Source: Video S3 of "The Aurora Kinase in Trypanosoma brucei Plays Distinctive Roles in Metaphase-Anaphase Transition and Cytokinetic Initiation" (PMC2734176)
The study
The authors add VX-680, a small-molecule inhibitor of the Aurora-like kinase TbAUK1, to synchronized procyclic T. brucei at different cell cycle stages, and ask what the kinase does in mitosis and cytokinesis. TbAUK1 forms the chromosomal passenger complex (CPC) with TbCPC1 and TbCPC2.

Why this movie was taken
It follows a live cell given the inhibitor in anaphase. Cells were synchronized in late S phase with hydroxyurea, released, and treated with 30 µM VX-680 about 3 h later. Imaging on an agarose pad began about 30 min after the cells were placed on it. Four panels, left to right: DIC; YFP (TbCPC2-EYFP, tagged at its own locus, green); DAPI channel (Hoechst-stained DNA, shown red; nuclei and the smaller kinetoplasts contain DNA); and 'Custom', a merge of the two fluorescence channels. Images were taken every 1 or 2 min; the printed clock runs from 0 to 360 min. The scale bar length is not stated.

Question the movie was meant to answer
With TbAUK1 inhibited from anaphase, where is TbCPC2-EYFP over time, and what happens to the nuclei and the cell?

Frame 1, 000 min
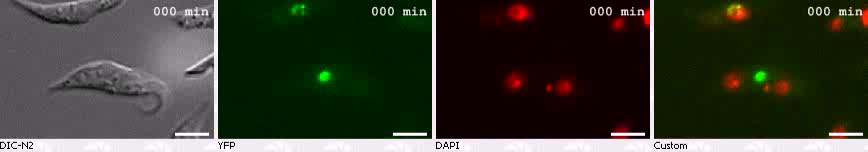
This is a procyclic trypanosome, the insect-midgut form, with a flagellum-bearing body, a nucleus and a kinetoplast (the mitochondrial DNA mass tied to the flagellar basal body). From other work, mitosis is closed, with the spindle forming inside an intact nuclear envelope. The CPC normally sits on kinetochores before anaphase and moves to the central spindle as they part; from late anaphase a second pool appears at the anterior tip of the new flagellum attachment zone (FAZ), where cytokinesis begins (PMC10987093), and then accompanies the furrow from anterior to posterior. VX-680 is already present, so the experiment asks whether the complex can make that last move, and the cell can divide, without TbAUK1 activity. TbCPC2-EYFP reports where the complex is, not whether the kinase is active.

The central cell has already separated its DNA into two nuclei within one undivided body, with no furrow resolved. One kinetoplast lies between them, as expected in late-mitotic procyclics; the bright spot lying over the nucleus farther from the curled flagellar tip may be the second. TbCPC2 is concentrated in one compact focus between the nuclei, slightly off the line joining them, which fits the central spindle midzone. By contrast, a neighbour with one visible nuclear mass carries several TbCPC2 puncta over its DNA, probably an earlier, pre-anaphase stage.

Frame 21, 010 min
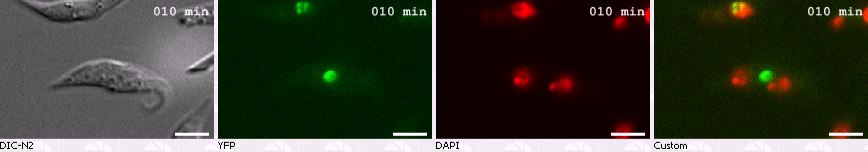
TbCPC2 stays in one compact focus midway between the two nuclei for these 10 minutes, with no distinct spot at the anterior dorsal side and no furrow. That fits a CPC held at the spindle midzone, but the interval is too short to separate a block from a slow step.

The nuclei are not still. The posterior nucleus slides toward the anterior one, and the distance between them falls by about a seventh. The TbCPC2 focus shifts the same way and keeps its place midway between them, as expected if it is tied to the spindle. Meanwhile the bright spot that lay over the posterior nucleus holds its position, so the nucleus is moving off it. The spot is probably the second kinetoplast, anchored to its basal body at the cell surface. The cell is thus approaching the posterior-to-anterior order kinetoplast, nucleus, kinetoplast, nucleus, typical of post-mitotic procyclics. Probably the anaphase spindle is shortening or relaxing after having pushed the nuclei apart. A dimmer centre also shows in the posterior nucleus, probably the DNA-poor nucleolus coming into focus.

The neighbour keeps its TbCPC2 puncta over one DNA mass, with no sign of anaphase.

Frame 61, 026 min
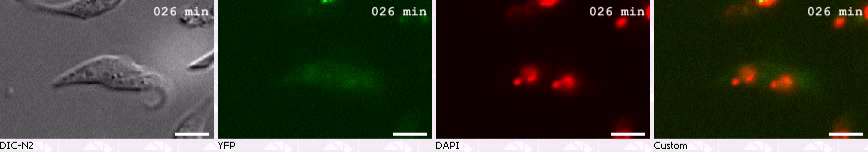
TbCPC2 leaves the midzone mainly by dispersing, and only a little of it gathers briefly where cytokinesis should start. The focus collapses between 12 and 16 min and is gone by 18 min, while a haze fills the cell body. The whole-cell signal stays within a few percent, so most of the complex is probably released rather than degraded, presumably as the spindle disassembles at mitotic exit. As the focus collapses, a diffuse patch rises ahead of the anterior nucleus, near the anterior end of the body. It is strongest at 16 to 20 min, about a third brighter than the adjacent haze, and fades from 22 min without sharpening into a spot or travelling. In the untreated cell filmed in this study, the anterior pool instead condenses into a bright spot that moves posteriorly. In other work, CIF1 and CIF2 recruit TbAUK1 to the new FAZ tip and its kinase activity then keeps them there (PMC9532997), so the complex here may be recruited but not retained. The patch could also be haze in a thicker part of the cell.

From about 20 to 26 min TbCPC2 begins to gather over both nuclei. The posterior nucleus continues forward until its stationary kinetoplast sits clear behind it. A dorsal step at 24 min smooths within minutes, so no lasting furrow has formed.

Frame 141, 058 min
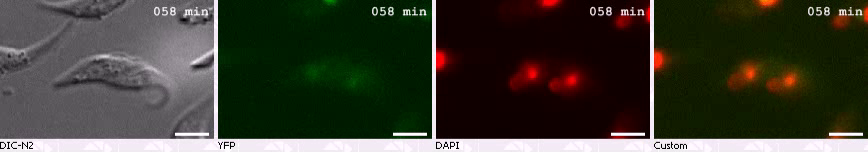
TbCPC2 moves from the haze into the two daughter nuclei. The patches that had begun to form by 26 min sharpen by 30 to 34 min, reaching about twice the signal between the nuclei by 40 min, as the cytoplasmic haze drains. The last trace of the anterior patch fades too, leaving no spot on the dorsal surface. The released complex is probably being re-imported, though new synthesis could contribute. Hoechst bleed-through is unlikely, since the kinetoplasts show no matching signal. In other work G1 cells lack detectable CPC proteins (PMC2396291), so this nuclear pool is not simply the normal state after division. Inhibiting TbAUK1 with Hesperadin also sends TbAUK1 to the nucleolus in some post-mitotic cells (PMC9532997).

The nuclei now hold a steady spacing, and no furrow enters from the anterior end. In the untreated cell of this study a furrow showed about 35 min after the midzone focus was lost, so cleavage is becoming late here. From 54 to 58 min a thin contour stands off the dorsal edge, probably the new flagellum, which looked similar in the untreated cell before it cleaved.

Both kinetoplasts gradually broaden and dim, the posterior one first. Defocus is likely, though kinetoplast DNA loosening is not excluded.

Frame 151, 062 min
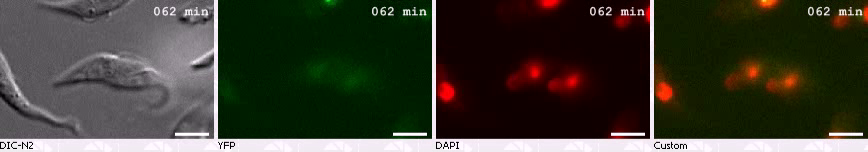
The central cell holds its post-mitotic, undivided state over these 4 minutes. TbCPC2 stays in two faint patches over the two nuclei, with no spot or line on the dorsal surface, and the body shows no furrow. The nuclear pool therefore looks stable on this scale rather than a brief stop on the way to the cortex, although cytokinesis could still start late. The kinetoplasts remain broad and dim, so their change is not a momentary tilt; this does not separate DNA loosening from a lasting shift in focus.

The only clear change is in a neighbour beside the posterior end of the central cell. It swings away by 60 min and lies in a new orientation by 62 min, its DNA moving with it, probably driven by its flagellum. If so, cells in the drug can still power motility, which argues against general collapse across the field, though it says nothing directly about the central cell's health.

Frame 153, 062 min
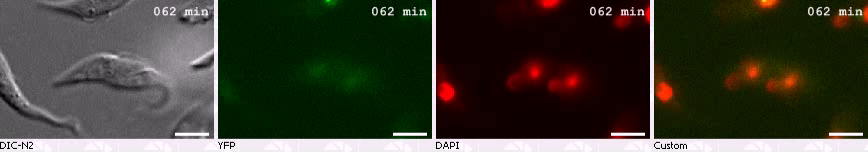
The central cell shows no change because both frames carry the same 62 min exposure; they add no time in which to test whether the cytokinesis block holds. TbCPC2 lies in two faint patches matching the two bright nuclei, with no dorsal focus, and the body is undivided with no furrow. The broad, dim kinetoplast lobes lie one posterior to each nucleus, and the tiny differences in their outlines neither support kinetoplast DNA loosening nor argue against it. The neighbours' unchanged positions likewise say nothing about whether they are moving.

The working picture stands: nuclear division is complete, TbCPC2 has returned to the nuclei after at most a brief, diffuse gathering at the anterior end, and cleavage has not begun. Only later time points can show whether the cell is truly blocked or just slow.

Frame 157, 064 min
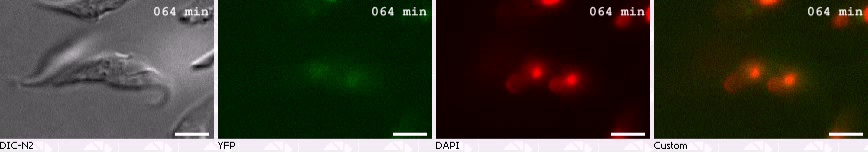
The central cell remains binucleate and undivided, and the large change beside it comes from another cell. The neighbour that lay off its posterior end at 62 min has left that position. By 64 min a blurred body, probably the same cell, lies against or across the central cell's posterior half. Only a faint DNA haze appears there, as expected if the neighbour's nucleus is now out of focus. The slender extension now seen at the posterior end is therefore probably the neighbour's, rather than a daughter pulling away or a furrow opening. A second large move within minutes strengthens the case that flagellar motility persists in the drug.

Within the central cell, TbCPC2 stays in two weak patches matching the two compact nuclei, with no focus on the dorsal surface. The kinetoplast lobes keep their places. The block in cytokinesis holds so far, but the overlapping body makes the posterior outline harder to judge.

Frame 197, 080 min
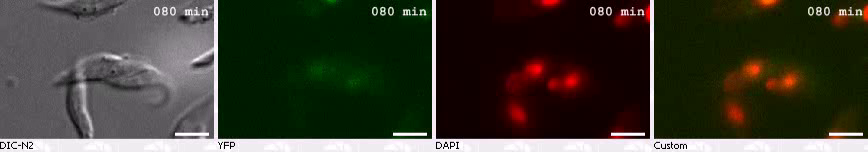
The central cell has finished nuclear division but still does not cleave. When the overlapping neighbour leaves by 66 min, the exposed body has one tapered posterior end and no furrow, confirming that the slender extension at 64 min belonged to the neighbour. The thin contour along the dorsal edge, probably the new flagellum, keeps changing shape without deepening into a cleft. The elongated body lying across the posterior end at 80 min arrives after 78 min with its own DNA mass, so it is another motile cell, not an emerging daughter.

TbCPC2 remains with the two nuclei. Its patches are best defined at 76 min, when the nuclear DNA also sharpens, which supports nuclear residence. Nothing gathers again at the anterior dorsal side, so about an hour after leaving the midzone the complex has not built up a lasting pool where the furrow should start.

The kinetoplasts now weaken an earlier idea: the anterior one tightens at 66 min, broadens again, then is compact at 76 min. Such rapid reversals point to focus changes rather than lasting kinetoplast DNA loosening.

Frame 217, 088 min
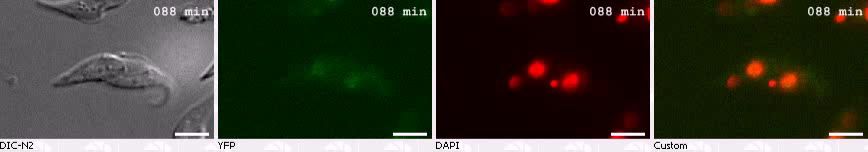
The central cell stays arrested-looking after mitosis: both genomes are segregated, but the body does not start to cleave. The motile cell that lay across its posterior end is gone by 82 min, leaving one tapered body with no anterior notch or furrow. TbCPC2 remains in two weak patches over the nuclei, with no dorsal focus or line, about 70 minutes after it dispersed from the midzone. This fits a failure to keep the complex at the site of furrow initiation without TbAUK1 activity, although a very late start is not excluded.

By 88 min both nuclei and both kinetoplasts sharpen, giving the clearest view yet of the kinetoplast, nucleus, kinetoplast, nucleus order. No DNA bridge is resolved between the nuclei, so trapped chromatin is an unlikely cause of the missing furrow. The sharpening is probably a return to focus rather than chromatin condensation, since all four DNA masses change together. It further weakens the earlier idea of kinetoplast DNA loosening.

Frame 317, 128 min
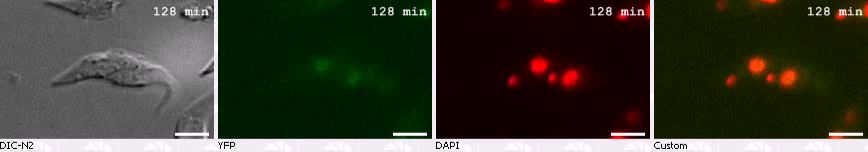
The central cell stays at the same post-mitotic point for another 40 minutes, with two segregated nuclei, two kinetoplasts and one undivided body. TbCPC2 remains in weak patches over both nuclei, with no dorsal spot or anterior furrow, about 110 minutes after it left the midzone. The untreated cell filmed in this study opened a furrow about 35 minutes after the same point, so a block before furrow ingression now looks more likely than a slow start. Neither nucleus shows a new spindle or TbCPC2 puncta, so there is no sign of another mitosis.

The free flagellar tip, curled in one hook since the start, begins to move. It straightens by 104 min, is hooked again at 108 to 112 min, and alternates between the two shapes until 128 min, so the flagellum of the arrested cell is probably beating under its own power.

At 114 min a neighbour at the field edge shows a bright, compact TbCPC2 focus over its DNA. A concentrated pool can therefore still be detected this late, which makes bleaching a poor explanation for the missing cortical signal. The kinetoplasts blur at 112 to 114 min and recover, again consistent with focus changes.

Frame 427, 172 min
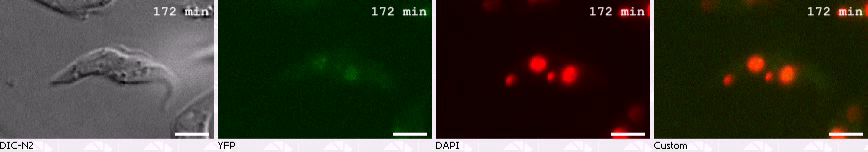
The central cell stays blocked between mitosis and cleavage for 44 more minutes, now about 150 minutes after TbCPC2 left the midzone. TbCPC2 remains weakly concentrated over the two nuclei, with no cortical spot or line, and no furrow opens from the anterior end. The nuclear pool has thus outlasted several times the interval in which the untreated cell of this study opened its furrow, which favours a block over a delay.

The dorsal contour that has stood off the body since about the first hour keeps rippling, and shallow mid-body dips come and go, at 132 and 156 min for example. Because they reverse within minutes and do not begin anteriorly, they are probably movements of the attached new flagellum and its membrane, not furrowing. The free tip keeps alternating between a hook and a straighter curve. Together these show that the arrested cell is probably still alive and motile.

The nuclei have drawn to their closest spacing, about a third less than at the start, and hold it. Neither enters another mitosis and no extra kinetoplast appears. The kinetoplasts blur at 134 and 148 min and recover each time, again consistent with focus changes.

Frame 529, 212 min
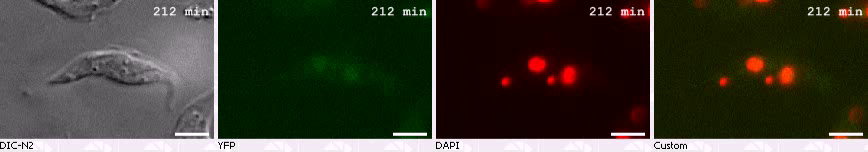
The central cell remains blocked after mitosis, still one body with two nuclei and two kinetoplasts about 190 minutes after TbCPC2 left the midzone. TbCPC2 stays as weak patches over both nuclei, with no dorsal focus or line. The patches are slowly fading, which could reflect protein turnover, bleaching or slight defocus. It is not evidence of export, because no signal gathers elsewhere. In the companion cell treated before metaphase, the same reporter kept its brightness for six hours on the metaphase plate, so turnover deserves weight.

The dorsal contour sharpens into a mid-body notch at 200 to 206 min and is smooth again by 212 min. Like the earlier dips it reverses and lies away from the anterior end, supporting flagellar or membrane rippling over an abortive furrow. The free tip continues to alternate, curled at 186, straight at 188, curled at 192 to 196 and straight at 198 min, so the arrested cell is probably still motile. Cells swim past at 174, 186 and 202 min without any effect on it.

The nuclei stay compact and separate, with no sign of another mitosis or an extra kinetoplast. Both kinetoplasts blur at 188 to 192 min and are compact again by 198 min, best explained by focus.

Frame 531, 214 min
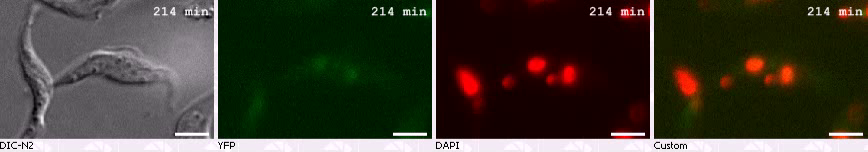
Another trypanosome swims up against the posterior end of the central cell within 2 minutes, so the new DNA there is not a product of the arrested cell. The newcomer is a whole, slender body with its own large, elongated nucleus and a fainter DNA mass beside it, probably an out-of-focus kinetoplast. Its arrival more than 3.5 hours into imaging suggests that cells in the drug can still swim. Its diffuse TbCPC2 haze lies slightly off the nucleus, but a moving cell can shift between sequential exposures, so this offset is weak evidence for where the complex sits.

The central cell remains blocked after mitosis. TbCPC2 stays in weak patches over both nuclei, about as faint as at 212 min, with no dorsal focus or line. The dorsal contour stands off the body again without an anterior furrow, consistent with earlier rippling. Both kinetoplasts blur together, probably from a small focus change, perhaps as the newcomer nudges the cell.

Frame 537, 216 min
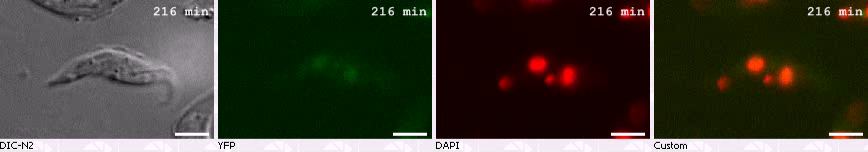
The visiting trypanosome swims off within 2 minutes, taking its nucleus and fainter DNA mass with it, and leaves the central cell still arrested between mitosis and cleavage. Its quick arrival and departure strengthen the case that cells in the drug can power their flagella, and its loss is not a daughter separating: the central cell keeps all four of its own DNA masses, two nuclei and two kinetoplasts, in one body with a single tapered posterior end.

TbCPC2 remains in two weak patches over the nuclei, with no dorsal focus or line and no anterior furrow. Contact with a motile neighbour has therefore not visibly triggered or helped cleavage. The posterior kinetoplast lies very slightly farther toward the posterior tip, probably because that end relaxed once the neighbour stopped pressing on it. The anterior kinetoplast looks more compact again, which fits another small focus or tilt change. The dorsal contour still stands off the body, consistent with the flagellar rippling seen before.

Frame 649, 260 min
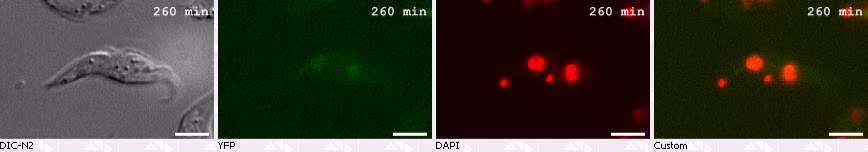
The central cell remains blocked after mitosis for another 44 minutes, about four hours after TbCPC2 left the midzone. It keeps two nuclei and two kinetoplasts in one body, with no furrow entering from the anterior end. TbCPC2 persists as two very weak patches over the nuclei, without a dorsal spot or line. Its return to the nuclei is therefore long-lasting, although so faint a signal could hide a small cortical pool.

Motile cells repeatedly run into the arrested one: across its anterior end at 218 min, across its posterior end at 226 min, and along much of its body at 250 min. At 250 min the cell seems to have two posterior tips, but the extra one belongs to the visitor: it is gone by 252 min and the four DNA masses are unchanged. Such contact neither triggers nor helps cleavage.

Neither nucleus forms a new spindle or bright TbCPC2 puncta, and no extra kinetoplast appears, so there is no sign of re-entry into mitosis; DNA replication cannot be judged by eye. Both kinetoplasts alternate between compact and broad, and granules look crisp when they are compact, which favours focus or tilt. The dorsal contour keeps shifting without deepening into a cleft, consistent with flagellar rippling.

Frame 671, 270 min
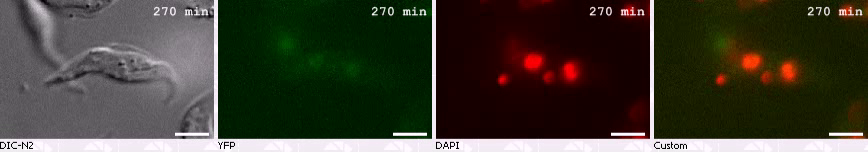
The central cell stays arrested after mitosis. The new TbCPC2 patch near its dorsal side at 270 min is not the complex reaching the cortex. It appears between 268 and 270 min, along with another trypanosome that reaches the posterior half and probably crosses it, since a thin tip emerges on the far side. The patch lies outside the central cell's outline, and a faint DNA haze lies beside it. Patch, haze and the newcomer's body are offset from one another, as expected if that cell swam between sequential exposures, so its motility seems intact in the drug.

The central cell's own TbCPC2 remains in two weak nuclear patches, with no anterior furrow and no sign of another mitosis. Both kinetoplasts alternate between compact and blurred every 2 minutes from 260 to 266 min, too fast and reversible for DNA remodelling, which strengthens the focus explanation. A dorsal bulge at 262 to 264 min flattens by 268 min, again consistent with flagellar rippling.

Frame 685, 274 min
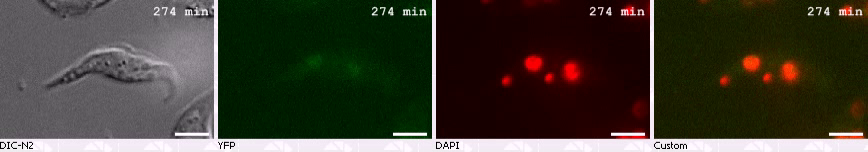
The central cell is still blocked after mitosis. The visiting trypanosome has swum away by 272 min, and the extra TbCPC2 patch and DNA haze beyond the dorsal side vanish with it. That confirms that both belonged to the visitor and that the arrested cell had not begun delivering its own complex to the cortex. The thin tip on the far side of the posterior half also goes, leaving one tapered posterior end, so it was not a daughter or a split in the body.

TbCPC2 stays in two weak patches over the nuclei, with no dorsal focus, and no furrow enters from the anterior end. The anterior kinetoplast, blurred at 270 min, is compact at 272 and 274 min, while cytoplasmic granules become crisp by 274 min, again favouring a return to focus over DNA remodelling. The dorsal contour changes shape at 272 min and partly settles by 274 min, probably more flagellar rippling, since it leaves no cleft.

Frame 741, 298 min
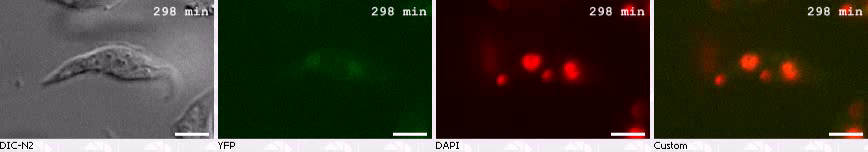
The central cell remains blocked between mitosis and cleavage, about 4 h 40 min after TbCPC2 left the midzone. TbCPC2 persists as two faint patches over the nuclei, with no dorsal focus, and no furrow enters from the anterior end. The two nuclei are slowly drifting apart again, by roughly a tenth since about 268 min, as the posterior nucleus slips back and the posterior end lengthens. No furrow accompanies this, so it is probably elongation or straightening of the body rather than division. The anterior nucleus keeps a lobed, unevenly stained outline without elongating or splitting, which probably reflects its DNA-poor nucleolus rather than a new mitosis.

A neighbour at the field edge briefly shows a much brighter TbCPC2 signal at 278 min. Strong reporter can therefore still be detected, although that cell may have had less light exposure.

The anterior kinetoplast blurs at 286 min while the posterior one stays compact, then sharpens by 290 min, which fits local tilt or flagellar movement. The dorsal contour keeps rippling without forming a cleft. The broad DNA haze near the posterior end at 298 min is probably an out-of-focus passing cell, since a blurred shadow also appears outside the body and all four of the arrested cell's DNA masses remain in place.

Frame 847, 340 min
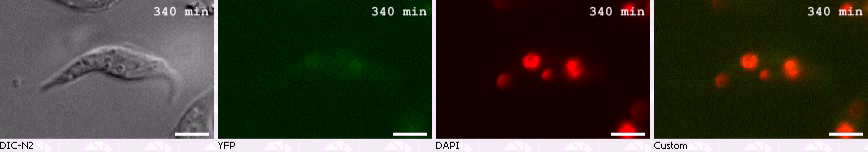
The central cell is still blocked between mitosis and cleavage at 340 min, more than five hours after TbCPC2 left the midzone. It keeps two nuclei and two kinetoplasts in one tapered body, with no anterior furrow. TbCPC2 remains in two weak patches over the nuclei, about twice the faint signal between them, without a dorsal focus. Its nuclear return has therefore not been followed by visible delivery to the cortex, though a weak cortical pool could be missed.

The DNA haze near the posterior end is gone by 304 min while all four DNA masses stay, supporting a passing cell as its source. Another motile cell lies across the anterior end at 314 min, where a furrow would start, and is gone by 316 min, leaving the outline unchanged. Neither nucleus elongates or splits; their dim centres and clefts probably mark nucleoli, so mitosis has not visibly restarted.

The posterior kinetoplast is compact at 318 min, broad at 324 to 326 min, compact again at 334 to 336 min and broad at 340 min; the anterior one also blurs at 324 to 326 min. These reversals within minutes fit focus and tilt better than lasting kinetoplast DNA loosening.

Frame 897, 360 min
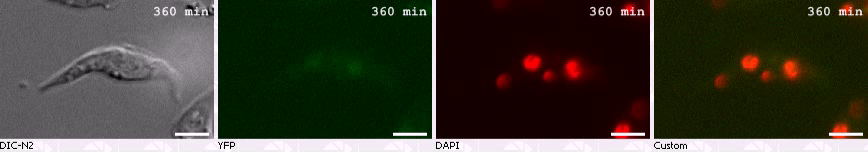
The central cell ends the recording still blocked between mitosis and cleavage, about 5 h 40 min after TbCPC2 left the midzone. It keeps two nuclei and two kinetoplasts in one tapered body. TbCPC2 remains weak over both nuclei, without a visible dorsal focus, and no furrow enters from the anterior end. The simplest reading is that TbAUK1 activity is needed after anaphase onset to establish a lasting pool of the complex at the anterior cortex and start cytokinesis, but not for TbCPC2 to return to the nuclei. Light damage could add to so long an arrest, although the untreated cell filmed in this study divided during time-lapse imaging.

Neither nucleus shows another mitosis. The posterior kinetoplast turns compact at 354 min while the anterior one blurs, by 356 min both are broad, and at 358 min the posterior one is compact again. Such fast, partly opposite changes suggest the cell tilting along its length, not kinetoplast DNA loosening. The dorsal contour still shifts without forming a cleft, so flagellar movement probably persists.

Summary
In untreated trypanosomes the CPC moves from the central spindle to the tip of the new flagellum attachment zone (FAZ) on the dorsal side, then travels with the anterior-to-posterior furrow (PMC2583928, PMC10987093). Here, with VX-680 present, the central cell began with its DNA already in two masses and TbCPC2 in one focus between them. The focus collapsed at 12 to 16 min and was gone by 18 min, leaving a cell-wide haze. At 14 to 22 min a diffuse patch also gathered near the anterior end, then faded without becoming a spot or moving. TbCPC2 collected over both nuclei from 20 to 30 min and stayed there, slowly fading, until 360 min. The cell settled into kinetoplast, nucleus, kinetoplast, nucleus order but never opened a lasting furrow. A rippling contour along the dorsal edge from about 56 min is probably the new flagellum, and kinetoplast blurring was mostly focus or tilt. TbAUK1 activity is probably needed to keep the complex at the anterior cortex and start cleavage.

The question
After inhibition in anaphase, TbCPC2 leaves the midzone, disperses, at most pauses diffusely at the anterior end, and returns weakly to both nuclei. The nuclei stay separate and the cell remains one undivided body for six hours. The movie answers these descriptive points clearly for one cell: 0 min shows the midzone focus, 16 to 20 min its loss and the anterior patch, 30 to 62 min nuclear return, and 172, 260 and 360 min the persistent binucleate state. In the study's untreated movie (TbCPC1), the anterior pool condenses, moves posteriorly, and a furrow shows about 35 min after the midzone focus is lost. Why division fails is answered only partly: a weak cortical pool could be missed, and light damage or another VX-680 target could contribute. Because DNA had already separated at 0 min, it cannot test whether TbAUK1 starts anaphase.

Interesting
First, the anterior patch may be an aborted recruitment. In other work CIF1 and CIF2 recruit TbAUK1 to the new FAZ tip, its activity then holds them there, and Hesperadin sends TbAUK1 to the nucleolus in some post-mitotic cells (PMC9532997). The patch is well supported, its identity less so, since a thicker part of the cell could look similar. Imaging TbCPC2 with CIF1 and nucleolar and FAZ markers would test it.

Second, the nuclei draw together: their spacing falls by about a fifth in the first 18 min, starting while TbCPC2 is still at the midzone, and by a third by about 130 min, then partly recovers after 260 min. The posterior nucleus slides past a kinetoplast that at first stays put. In the untreated cell the spacing rose early and then held. Spindle collapse is a guess; confidence is moderate, because tilt alters apparent spacing. Imaging tubulin in three dimensions would help.

Third, the kinetoplasts move apart by about 40% by 230 min, and after about 215 min the posterior end extends while the anterior nucleus barely moves, so basal body separation and microtubule growth may continue without division. Confidence is low to moderate, since the cell may have straightened. YL1/2 labelling would test this. Neither another mitosis nor extra kinetoplasts appear; drug washout, EdU and an inhibitor-resistant TbAUK1 would show whether that reflects TbAUK1 loss or a stalled cell.

